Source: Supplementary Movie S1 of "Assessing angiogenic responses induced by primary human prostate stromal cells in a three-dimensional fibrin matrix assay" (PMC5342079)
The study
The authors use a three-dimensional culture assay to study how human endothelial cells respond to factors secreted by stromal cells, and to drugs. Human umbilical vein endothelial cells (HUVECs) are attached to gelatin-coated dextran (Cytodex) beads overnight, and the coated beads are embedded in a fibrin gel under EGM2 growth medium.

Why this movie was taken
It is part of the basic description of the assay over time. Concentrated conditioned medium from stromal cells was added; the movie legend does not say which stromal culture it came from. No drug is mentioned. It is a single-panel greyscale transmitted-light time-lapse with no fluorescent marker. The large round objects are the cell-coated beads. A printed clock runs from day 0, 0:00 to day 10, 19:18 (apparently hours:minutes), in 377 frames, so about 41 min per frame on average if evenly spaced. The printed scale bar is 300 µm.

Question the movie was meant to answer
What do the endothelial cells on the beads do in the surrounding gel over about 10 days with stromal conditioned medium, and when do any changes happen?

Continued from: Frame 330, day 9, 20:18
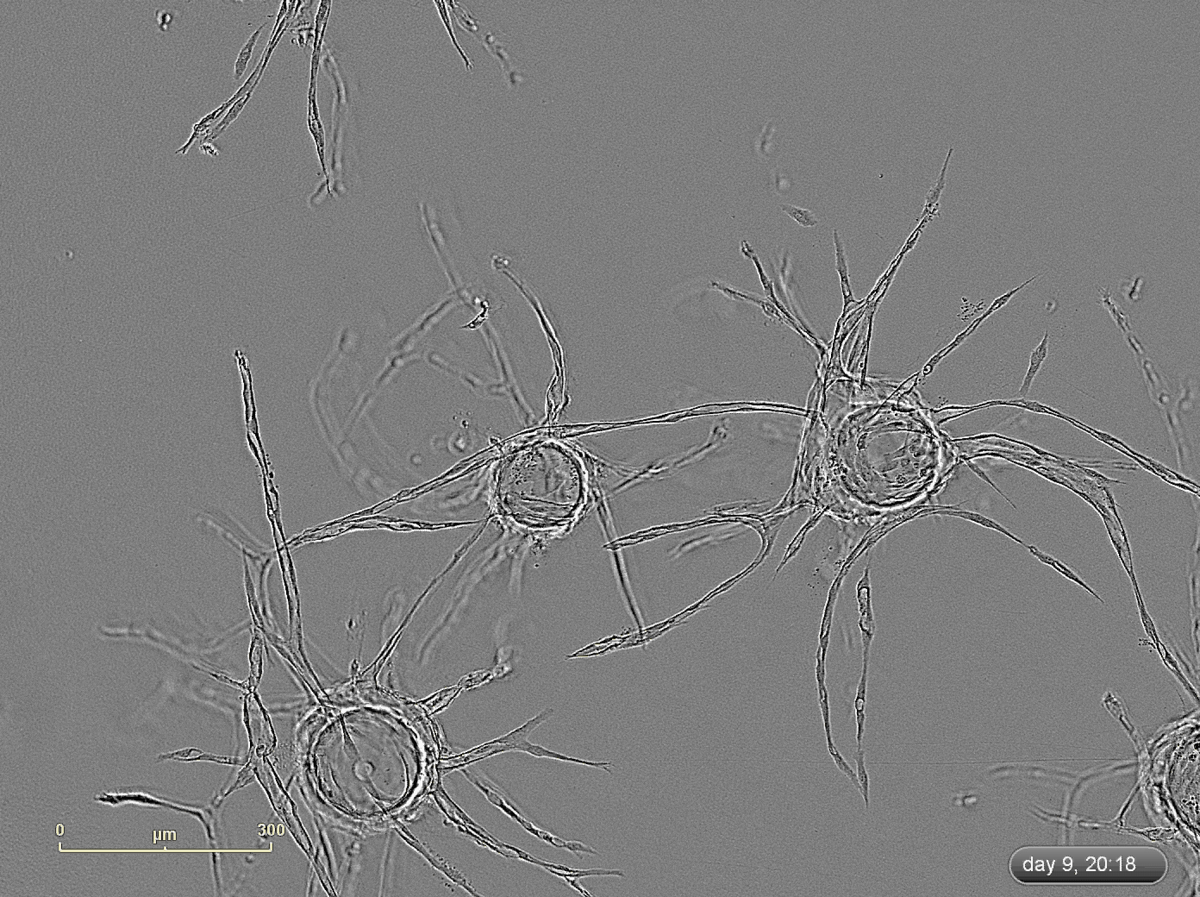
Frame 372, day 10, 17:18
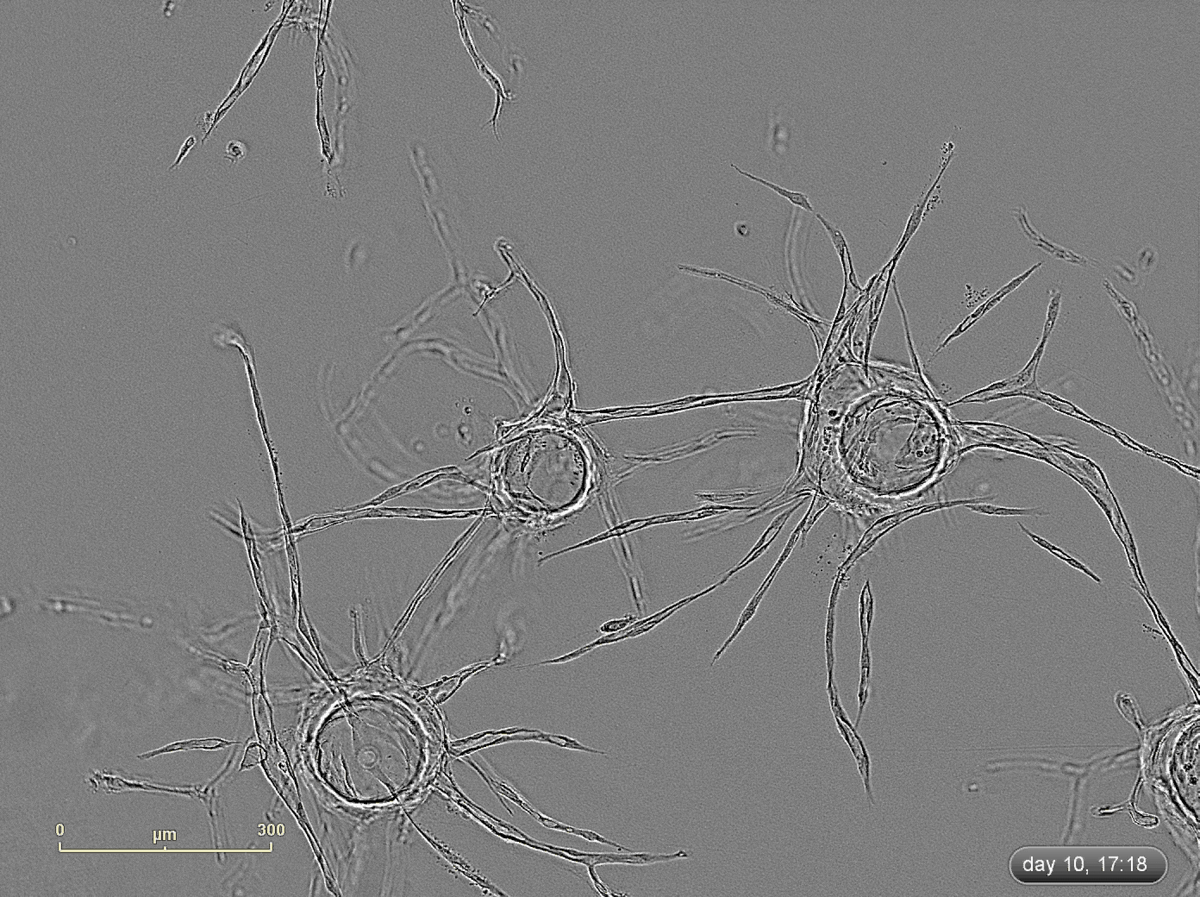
The endothelium is trading cells between sprouts as it remodels. On the right-hand bead, two detached spindles have been recaptured: one formed a side branch by about day 10, 6:48, and another joined the upper sprout's tip after 13:48. The upper-right and lower-right sprouts, however, lost their leading cells by day 9, 23:48 and day 10, 6:48. Traction on reversible VE-cadherin junctions could explain both outcomes. The free chain now runs into the regrown sprout, probably by sharing or exchanging cells.

That bead's short downward-left sprout regrew roughly 150 µm, near 7 µm/h. Its long lower-left sprout advanced past an oval body left alongside, probably an overtaken tip cell, and nearly reaches the lower-left bead. The earlier contact with the smallest bead's arm now looks like a crossing, since only the sprout stays sharp.

The lower-left bead pruned its fork to one prong. The upper link still reaches the smallest bead, but its strand over that bead appears broken after 13:48, leaving a slack leftward arm.

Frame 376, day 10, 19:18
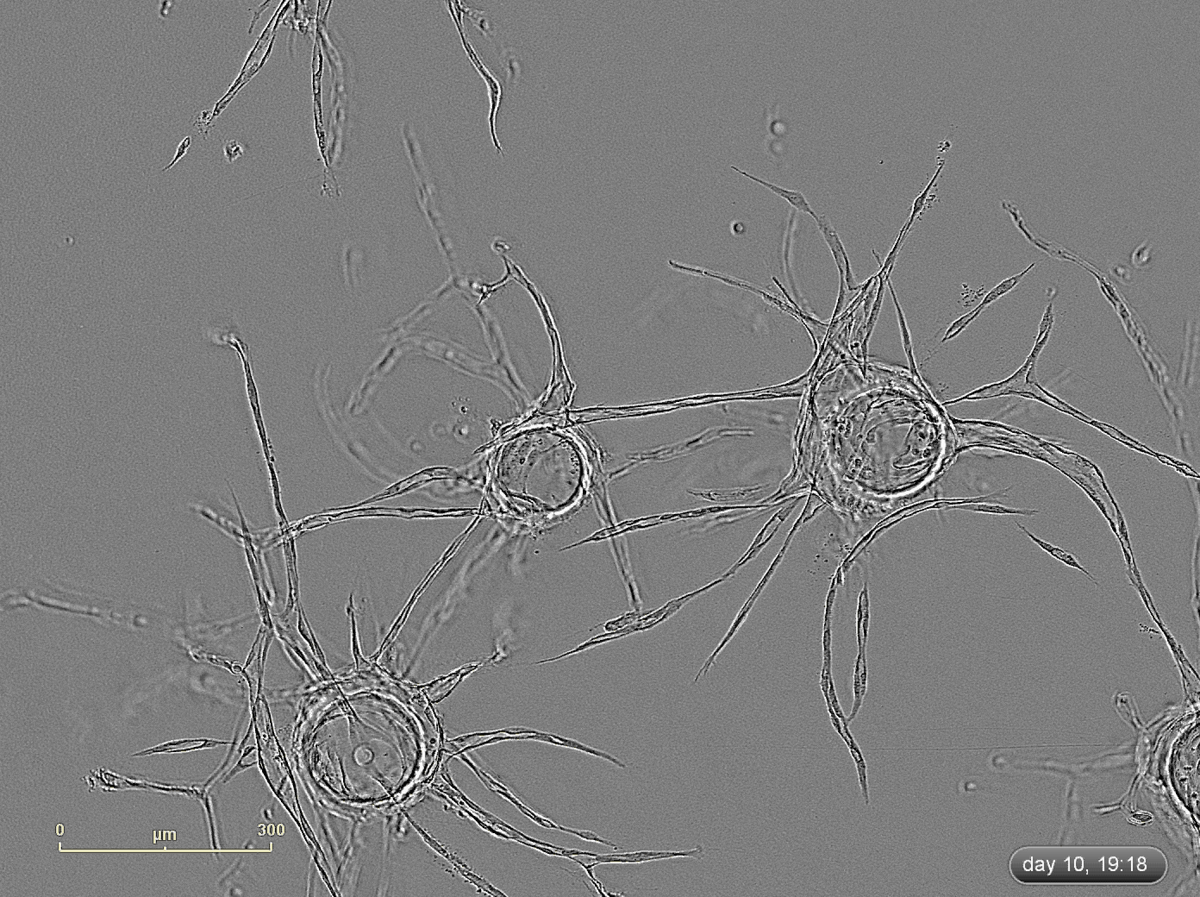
The endothelium ends the recording still remodelling, with extension and retraction on neighbouring sprouts of the same bead. The right-hand bead's short downward-left sprout gained roughly 30 µm, mostly a thin leading process, while the sprout above it drew back by at least 30 µm. Opposite outcomes so close together favour local control by tip protrusion, adhesion and actomyosin pull over a general loss of growth signal.

The lower-left bead is also active: two right-pointing sprouts each lengthened by roughly 25 to 35 µm, and its upper stub sharpened into a narrow protrusion. On the right, the detached upper segment now appears continuous with the chain below it, another possible recapture, though improved focus could reveal an existing link. The oval body beside the long lower-left sprout lies closer against it, so it may be a living cell rejoining.

The upper link holds, and other spindles remain separate. By day 10 the endothelium is therefore a dynamic, partly connected network, with fusion and open lumens unproven.

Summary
The endothelium on each bead acted like a parent vessel wall, sending cells into fibrin as sprouts. Its coats were smooth at day 0, 0:00, then extended fine, branched arms by about 3 to 5 h, too early to need division. These arms turned over with little net gain through day 1, leaving dotted remnants in the gel, probably through competing actin extension and actomyosin retraction. By day 2, 20:00 a few thicker spindles suggested that cell bodies were entering the gel, presumably helped by proteolysis. More sprouts were recruited from about day 3, 13:00 through day 4, and many exceeded 200 µm by day 6, usually advancing at roughly 5 to 10 µm/h, with bursts near 20 µm/h.

The endothelium also broke and mended its sprouts: one separated and was linked again on day 4, a tip cell was shed and its sprout regrew on day 5, and from day 6 shedding, recoil, regrowth and recapture were common. A few cells broke into granular debris, probably by dying. By day 7, 18:48 all four beads were joined in projection, although some contacts proved to be crossings. Remodelling continued to day 10, 19:18, with the upper link between two beads still holding. Notch selection, VE-cadherin junctions and division are inferred from other work.

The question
The movie answers what the cells do, and when, clearly for these beads. Probing begins at 3 to 5 h, slow invasion is evident by day 2, 20:00, and recruitment and elongation dominate days 3 to 6. Contacts and breakage then coexist to day 10. The frames at day 0, 0:00 and 5:00, day 2, 20:00, day 4, 19:00, day 7, 18:48 and day 10, 19:18 show this sequence.

It answers only partly whether a vessel network forms, because fusion, lumens and cell numbers are unresolved. It cannot show that stromal factors caused the sprouting, since there is no comparison without conditioned medium and only four beads are followed, with further sprouts entering from outside the field.

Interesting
First, detached endothelial cells survived and some rejoined sprouts, from a spindle relinked on day 4 to others recaptured between day 9, 20:18 and day 10, 17:18. This could mean that traction breaks junctions that can re-form. I am fairly sure of separation and reattachment in projection, less of the cause. VE-cadherin-GFP with confocal stacks, plus mild myosin inhibition, would test it.

Second, a sprout that recoiled by day 7, 23:48 regrew about 105 µm by day 8, 12:48: roughly 70 µm in two hours, almost back to its old reach, then only about 4 µm/h. The cells may have reused a track already cleared in the fibrin. The two speeds are well supported; the track is a guess. Labelled fibrin, laser removal of tip cells and a protease inhibitor added after recoil would test it.

Third, two sprouts of the right-hand bead joined near their tips by day 7, 15:18, and the resulting loop narrowed to a slit by day 8, 12:48; nearby, a broad sprout has paired outlines by day 10, 19:18, where several strands lay close together at day 9, 12:48. Neighbouring sprouts may merge, or a lumen may be opening; I am fairly sure of the loop, less of true fusion. Confocal sections stained for podocalyxin and VE-cadherin would distinguish these.

